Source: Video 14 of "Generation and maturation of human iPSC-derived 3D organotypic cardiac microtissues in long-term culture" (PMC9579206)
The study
The authors differentiate hiPSCs towards heart lineages in flat culture, dissociate them on day 15 and let them aggregate without a scaffold in round-bottom low-attachment wells. They keep these 3D microtissues in long-term culture and examine their cells, structure, metabolism and drug responses.

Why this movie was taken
It belongs to the doxorubicin series (Videos 9-14). Microtissues more than 50 days old were kept in plain medium or in 0.1 or 1 µg/mL doxorubicin, a chemotherapy drug known to be toxic to the heart, and filmed daily for 6 days. The available legend does not describe this file; from the file order it is probably 1 µg/mL on day 6, but dose and day are not confirmed. One microtissue is seen by transmitted light on a confocal microscope, with no fluorescent marker. The methods give recordings of 15 s, equivalent to 60 frames per second. Single panel, no printed clock; scale bar 200 µm.

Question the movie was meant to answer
What do the shape, edges and movement of a cardiac microtissue look like at this point in the doxorubicin test?

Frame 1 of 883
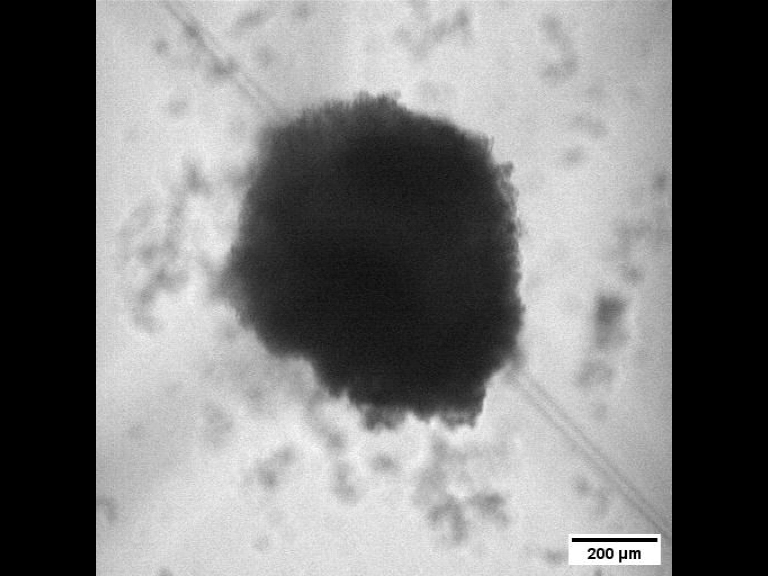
This microtissue is a scaffold-free ball of hiPSC-derived heart-lineage cells, held together by cell-cell junctions and the matrix its cells secrete. In such tissues, cardiomyocytes normally fire spontaneously, gap junctions spread the action potential, and the calcium released in each cell shortens its sarcomeres, so the whole ball twitches as one; stromal cells usually supply matrix and mechanical support. Doxorubicin attacks this system by poisoning topoisomerase II and damaging DNA and mitochondria, which in other cardiac models disrupts calcium handling and sarcomeres and kills cells. The recording tests whether coordinated contraction survives, and a single frame cannot answer that.

The tissue remains one compact body about 700–800 µm across, too thick and dense for transmitted light to show its interior, so the viability of the core is unknown. Its surface, however, looks poorly held together: the rim is ragged, with cell-sized knobs and notches, and loose lobes hang from the lower margin. Clumps of material lie scattered around it, mostly out of focus. Together these suggest that outer cells are dying or losing adhesion and being shed, probably through drug toxicity, although ageing, handling or residue already in the well could contribute, and the dose is unconfirmed.

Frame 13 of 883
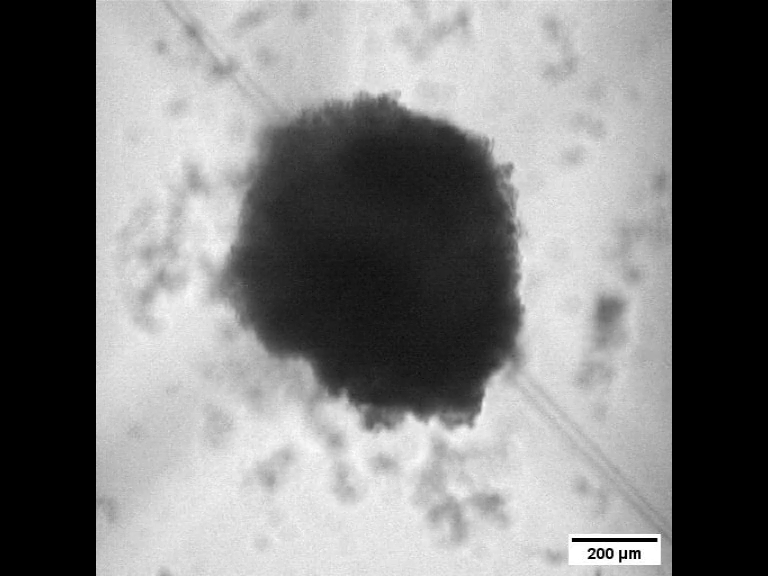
The microtissue is relaxing. Over the first 0.1 s its lower lobes slide back by about 2.5 µm, fast at first and then more slowly, and the neighbouring flank of the rim settles back with them. By 0.2 s both are within about half a micrometre of where they come to rest. The clumps around the tissue do not share this movement, so the stage is not drifting.

A slowing return like this is what cardiomyocytes produce as calcium is pumped back into the sarcoplasmic reticulum, cross-bridges detach and stretched matrix and sarcomeres recoil. It is therefore probably the tail of a contraction that began just before the recording, which would mean that some cells can still fire, shorten and relax. Passive settling after a disturbance could look similar, and one partial cycle gives no rate. The general brightening over the same frames is shared with the cell-free medium and says nothing about the cells. No cell detaches from the ragged surface.

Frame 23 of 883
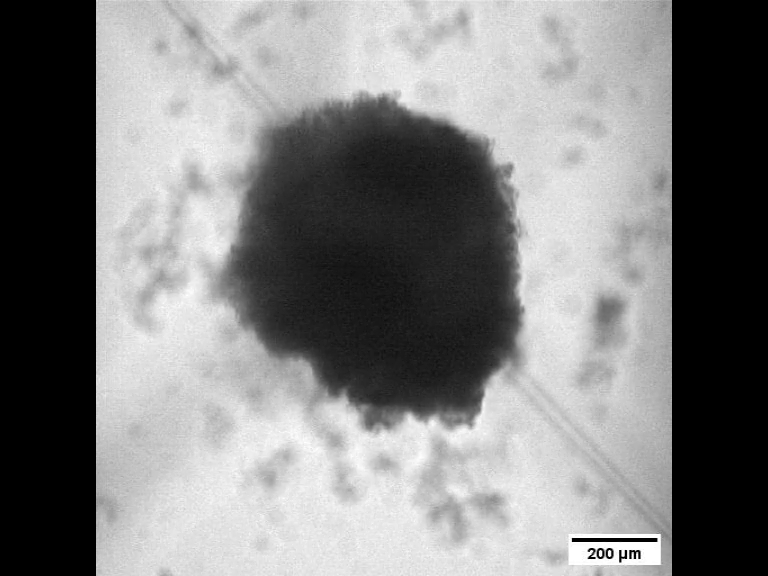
The microtissue is now mechanically at rest. From about 0.2 to 0.37 s the last few tenths of a micrometre of the earlier recoil fade, and the rim knobs and lower lobes then hold their positions with no new inward pull. The clumps around the tissue also stay put.

This is what a diastolic pause should look like: cytosolic calcium low, cross-bridges detached, and the tissue held at its resting length by its matrix and junctions. The lobes settle to one position and stop, so relaxation looks complete at the rim and nothing points to a contracture building up. The pause is still far too short to say whether the cells are simply between beats, as is common in other hiPSC-derived cardiac tissues, or have stopped firing. The surface neither loosens further nor sheds a cell, as expected if its damage develops over hours to days.

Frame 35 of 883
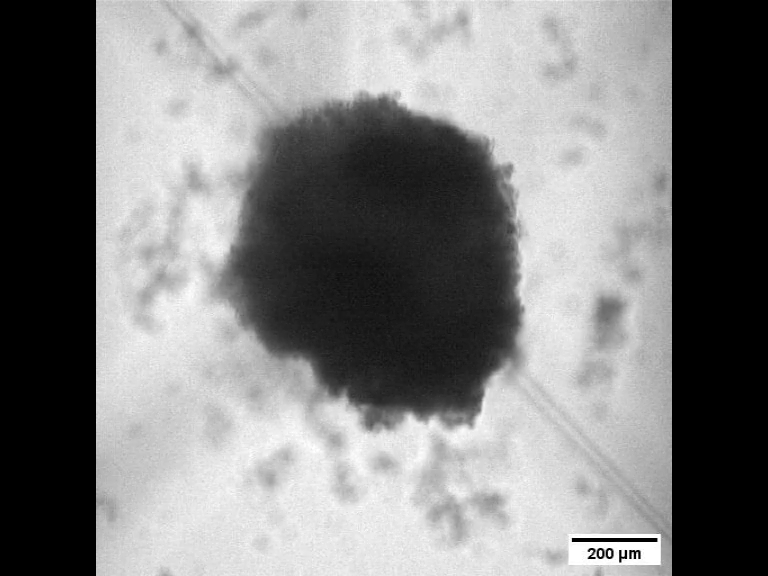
The microtissue remains at rest, with no contraction since its recoil ended about 0.4 s ago, assuming 60 frames per second. Its rim neither draws inward nor recoils, and the thin lobes at the lower margin, which moved most during that recoil, keep their shape and attachment. No part of the edge twitches alone either, so there is no sign of patches of cardiomyocytes beating out of step after losing electrical coupling.

The opaque core could still hide weak internal shortening. The pause is well within the normal gap between beats in other hiPSC-derived cardiac tissues, so it gives no reason to suspect drug-induced arrest. During such a pause, pacemaker-like cells would normally be depolarising slowly towards threshold, which transmitted light cannot show. The ragged surface sheds nothing new, and its loose lobes stay attached despite their poor cohesion.

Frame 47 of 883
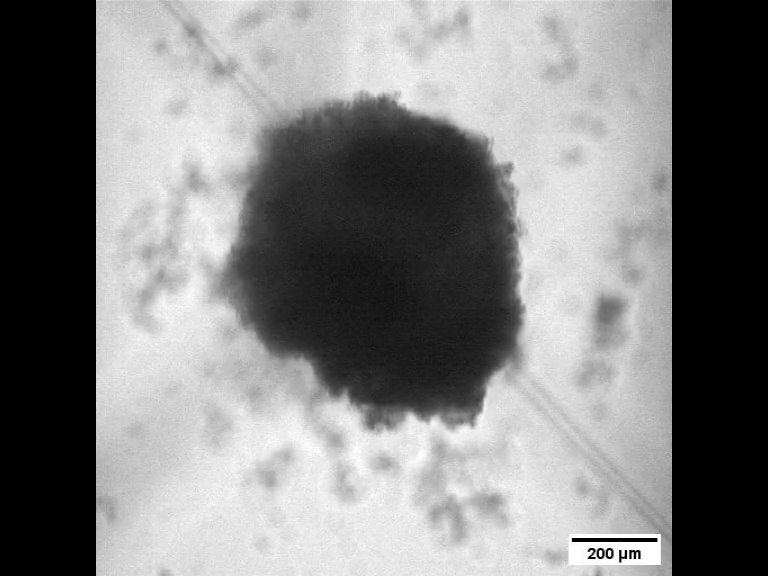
The microtissue contracts. From rest at about 0.57 s, its lower lobes swing some 7.5 µm within about 0.1 s, reach their furthest point near 0.67 s and are already about halfway back at 0.77 s. They travel mostly sideways along the lower margin and slightly inward. The rest of the rim starts within about 0.03 s of them: the lower flanks move 4–5 µm, the upper margin draws inward by about 2 µm, and the far flank shifts by barely 1 µm.

A near-simultaneous start at sites hundreds of micrometres apart fits an action potential spreading through gap junctions, each cell's calcium release then shortening its sarcomeres. The surrounding clumps stay still, so the tissue itself moves. The movement is lopsided, probably because active muscle, attachment or stiffness is uneven, and the lobes may be swung passively by muscle deeper inside. Excitability, calcium release and sarcomeres therefore survive in at least part of the tissue, whatever drug it received. No cell detaches from the ragged surface.

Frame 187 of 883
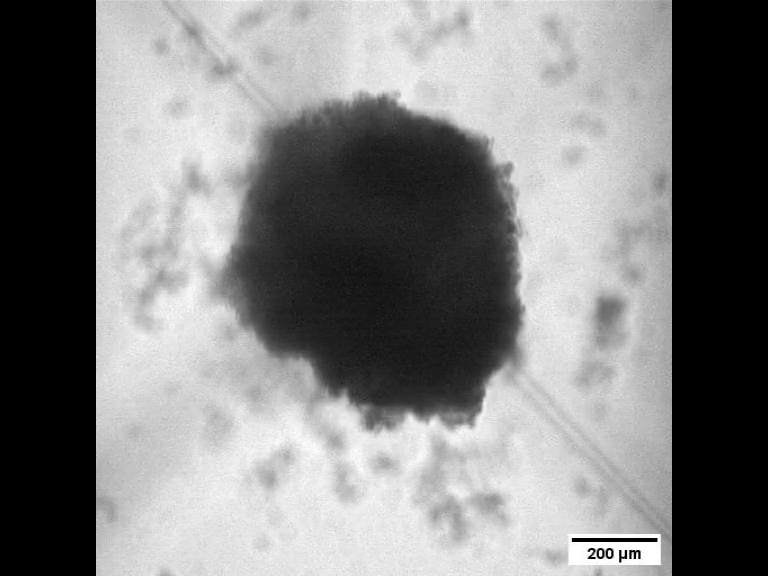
The microtissue beats rhythmically. It finishes relaxing by about 0.9 s, then contracts three more times, peaking near 1.4, 2.2 and 2.9 s, and at 3.1 s it is partway through its next relaxation with the lower lobes still almost 2 µm from rest. The beats are about 0.76 s apart, close to 78 per minute, and each swings the lobes by the same 7.5 µm or so.

Equal spacing and equal size suggest a single dominant pacemaker region driving the same coupled cells each time, with calcium stores refilled between beats. Each twitch rises in about 0.1 s and is mostly relaxed within 0.35 s, leaving over half the cycle at rest. The edge returns to the same position every time, so no contracture is developing. The shoulder of the rim between the upper margin and the beaded flank reaches its furthest point up to 0.1 s after the lobes; later activation or passive rocking of the body could explain this. The ragged surface sheds no visible cells, so its damage probably predates the recording.

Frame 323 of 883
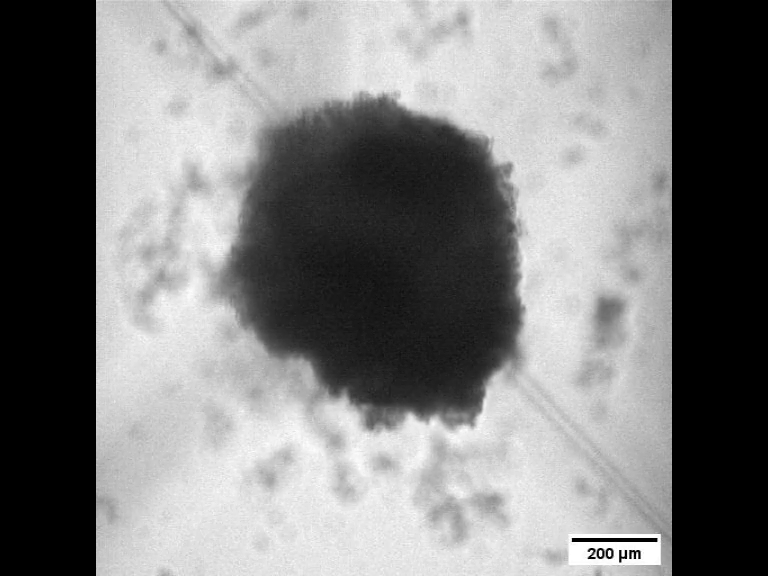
The microtissue keeps its rhythm, contracting three more times between 3.1 and 5.4 s, with peaks near 3.7, 4.5 and 5.2 s. The interval stays at about 0.76 s and the lower lobes again swing by about 7.5 µm. At 5.4 s they are roughly two-thirds of the way back to rest.

The whole rim joins every beat, and no patch twitches alone or drops one, so conduction reaches the moving parts reliably each time. This argues against the irregular or fragmented beating expected if damage had broken gap-junction coupling into islands. The silhouette shrinks by only about 0.2% at each peak, so most of the visible movement is the body being shifted and bent by uneven pull, not evenly squeezed. Shortening along the light path would not show. The lobes ride through each beat without tearing, so the adhesion that remains withstands the load even where the surface is ragged.

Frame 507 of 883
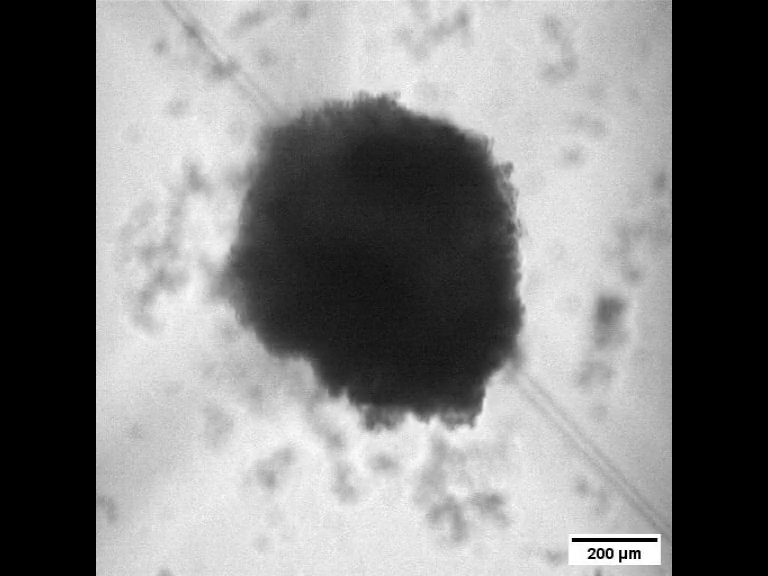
The microtissue beats four more times between 5.4 and 8.4 s, with peaks near 6.0, 6.8, 7.5 and 8.3 s, and at 8.4 s it is relaxing again. The interval remains about 0.76 s and the lobe swing about 7.4 µm, so neither pacemaking nor contraction is failing on this timescale.

Relaxation also keeps its form, with a quick return followed by a slower tail of a few tenths of a micrometre that ends before the next beat. Steady relaxation suggests that calcium removal keeps pace with release. In other models doxorubicin can slow calcium removal, but whether it has done so here would need this tissue's own earlier recordings. The clumps around the tissue do not move with the beats and are probably settled on the well or too far away to be stirred. No cells shed, and adhesion and matrix still hold the lobes to the body.

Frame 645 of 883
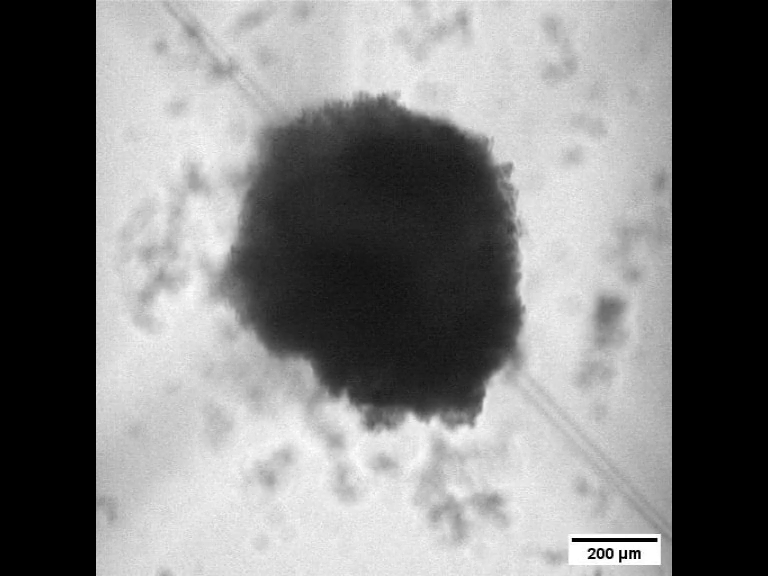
The microtissue continues its steady beat, with three contractions between 8.4 and 10.7 s, peaking near 9.1, 9.8 and 10.6 s, and it is again relaxing at the end. The interval is unchanged at about 0.76 s and the lobes swing by 7.3–7.4 µm.

Thirteen full beats have now passed with their spacing constant to within a frame or so. This steadiness suggests one stable pacemaker site, since competing sites or intermittent block would make the interval wander or drop beats. In hiPSC-cardiomyocytes given 156 nM doxorubicin repeatedly, arrhythmic beating and smaller beats were reported after 6 days [PMC5065579]; this tissue shows no arrhythmia in the seconds recorded, while its beat size cannot be judged without its own baseline. The lower lobes stay attached, so their adhesion is stable over seconds even if drug damage is progressing over days.

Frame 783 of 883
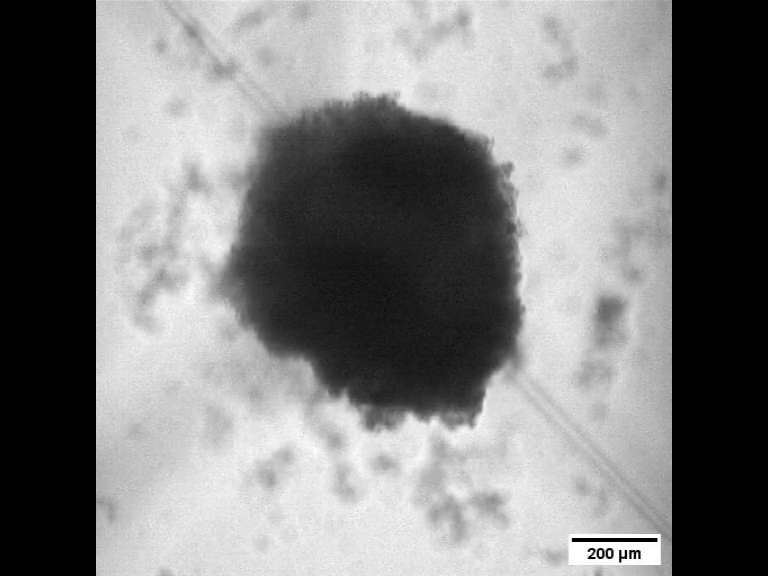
The microtissue beats three more times between 10.7 and 13.0 s, peaking near 11.4, 12.1 and 12.9 s, and is relaxing at the end. Interval and lobe swing, about 0.76 s and 7.4 µm, are as before, and the rim returns to the same resting outline after each beat.

The pattern of movement is also fixed: the lower margin travels furthest, the opposite upper margin draws in by about 2 µm, and the far flank hardly moves. A fixed pattern implies that the same muscle contracts in the same order each time. The quiet flank could hold fewer living cardiomyocytes, more stromal tissue, or muscle pulling out of the image plane; drug injury and uneven tissue make-up would look alike. Calcium imaging would show whether it fires, and comparison with untreated tissues and this tissue's earlier days would show whether rate or strength has changed. No cells visibly shed.

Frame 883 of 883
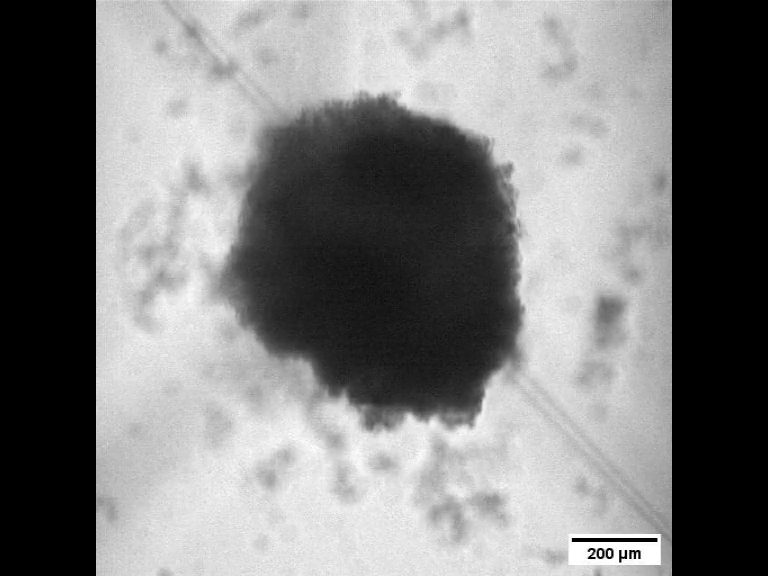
The microtissue finishes the recording still beating. It contracts twice more, peaking near 13.7 and 14.4 s, and by 14.7 s it has relaxed to within about half a micrometre of its resting outline. That makes 19 complete beats at about 78 per minute. The lobe swing of these last two, 7.1–7.2 µm, is only a few per cent below that of the first beats, too small a difference over 15 s to call fatigue.

Spontaneous pacemaking, calcium cycling and shortening therefore all persist in enough coupled cardiomyocytes to move the whole rim, although the surface is ragged and poorly held. If this tissue was in doxorubicin, the drug has not stopped it; loss of some cells, a slower rate or a weaker beat would all remain compatible with what is seen. The tissue keeps its compact form with no visible shedding, so its junctions and matrix bear repeated contraction even at the loose lobes.

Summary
The microtissue beats regularly throughout the recording. It is already relaxing in the first frames, then completes 19 similar beats, peaking from frame 41 (0.7 s) to frame 867 (14.4 s). They come every 46 frames or so: about 0.76 s, or 78 per minute at 60 frames per second. Each reaches its peak in about 0.1 s, lasts roughly 0.2 s at half height and is mostly relaxed within 0.35 s.

Such a rhythm probably reflects spontaneous cardiomyocyte firing, with calcium release driving sarcomere shortening and gap junctions spreading excitation. The whole rim starts to move within about 0.03 s, so the contraction is coordinated. The lower lobes swing furthest, about 7.5 µm; the upper margin draws in by about 2 µm and the far flank moves by about 1 µm. Between beats the edge returns to the same position, with no visible contracture and only a few per cent less movement after 15 s.

The body stays compact, about 700–800 µm across, with a ragged rim, attached lower lobes and surrounding clumps. No cell visibly detaches, so any surface damage probably developed earlier.

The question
The movie answers most of it. Frames 1, 35, 187, 645 and 883 show a dense, compact tissue with a ragged rim, loose lower lobes and scattered clumps. Tracking the rim shows regular, coordinated but lopsided beating; the clumps and background stay still, which argues against whole-image shaking.

If this is 1 µg/mL on day 6, doxorubicin has not abolished beating. Videos 9–13, presumably of the same series, beat faster, at about 105–123 per minute on the same time base. Four of them also move their rims more (median about 7–10 µm per beat, against 2.5 µm here), while Video 13, also ragged and surrounded by debris, matches this one at 2.5 µm. A slower, smaller beat would fit toxicity: in other hiPSC-cardiomyocytes, repeated doxorubicin lowered beat rate and amplitude by day 6 [PMC5065579]. But the doses and days of these files are unconfirmed, they may show different tissues, and rim movement depends on shape and attachment. The opaque core's viability, and doxorubicin's role in the rough surface, remain unknown.

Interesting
First, a steady rhythm coexists with a poorly held surface. Outer cells may be damaged while a coupled contractile population survives. The coexistence is clear, but this explanation is only moderately likely. Viability and troponin staining of sections, alongside calcium imaging and untreated controls, could test it.

Second, the lower margin mainly slides sideways, with a smaller inward component, and the silhouette shrinks by only about 0.2% per beat. The shoulder between the upper margin and the beaded flank peaks up to 0.1 s after the lobes. The pattern is secure; whether it reflects uneven muscle, delayed activation, or passive rocking about an attachment is a guess. Calcium imaging with motion maps would separate active from passive regions.

Third, the beat interval varies by less than about 1%, suggesting one dominant pacemaker region. Image noise does not repeat from beat to beat, so the file is not a looped beat. Confidence in the regularity is high, but low for its source, since the background mentions no pacing. Voltage mapping could locate the initiation site, and an HCN-channel blocker could test whether the pacemaker current sets the rate.

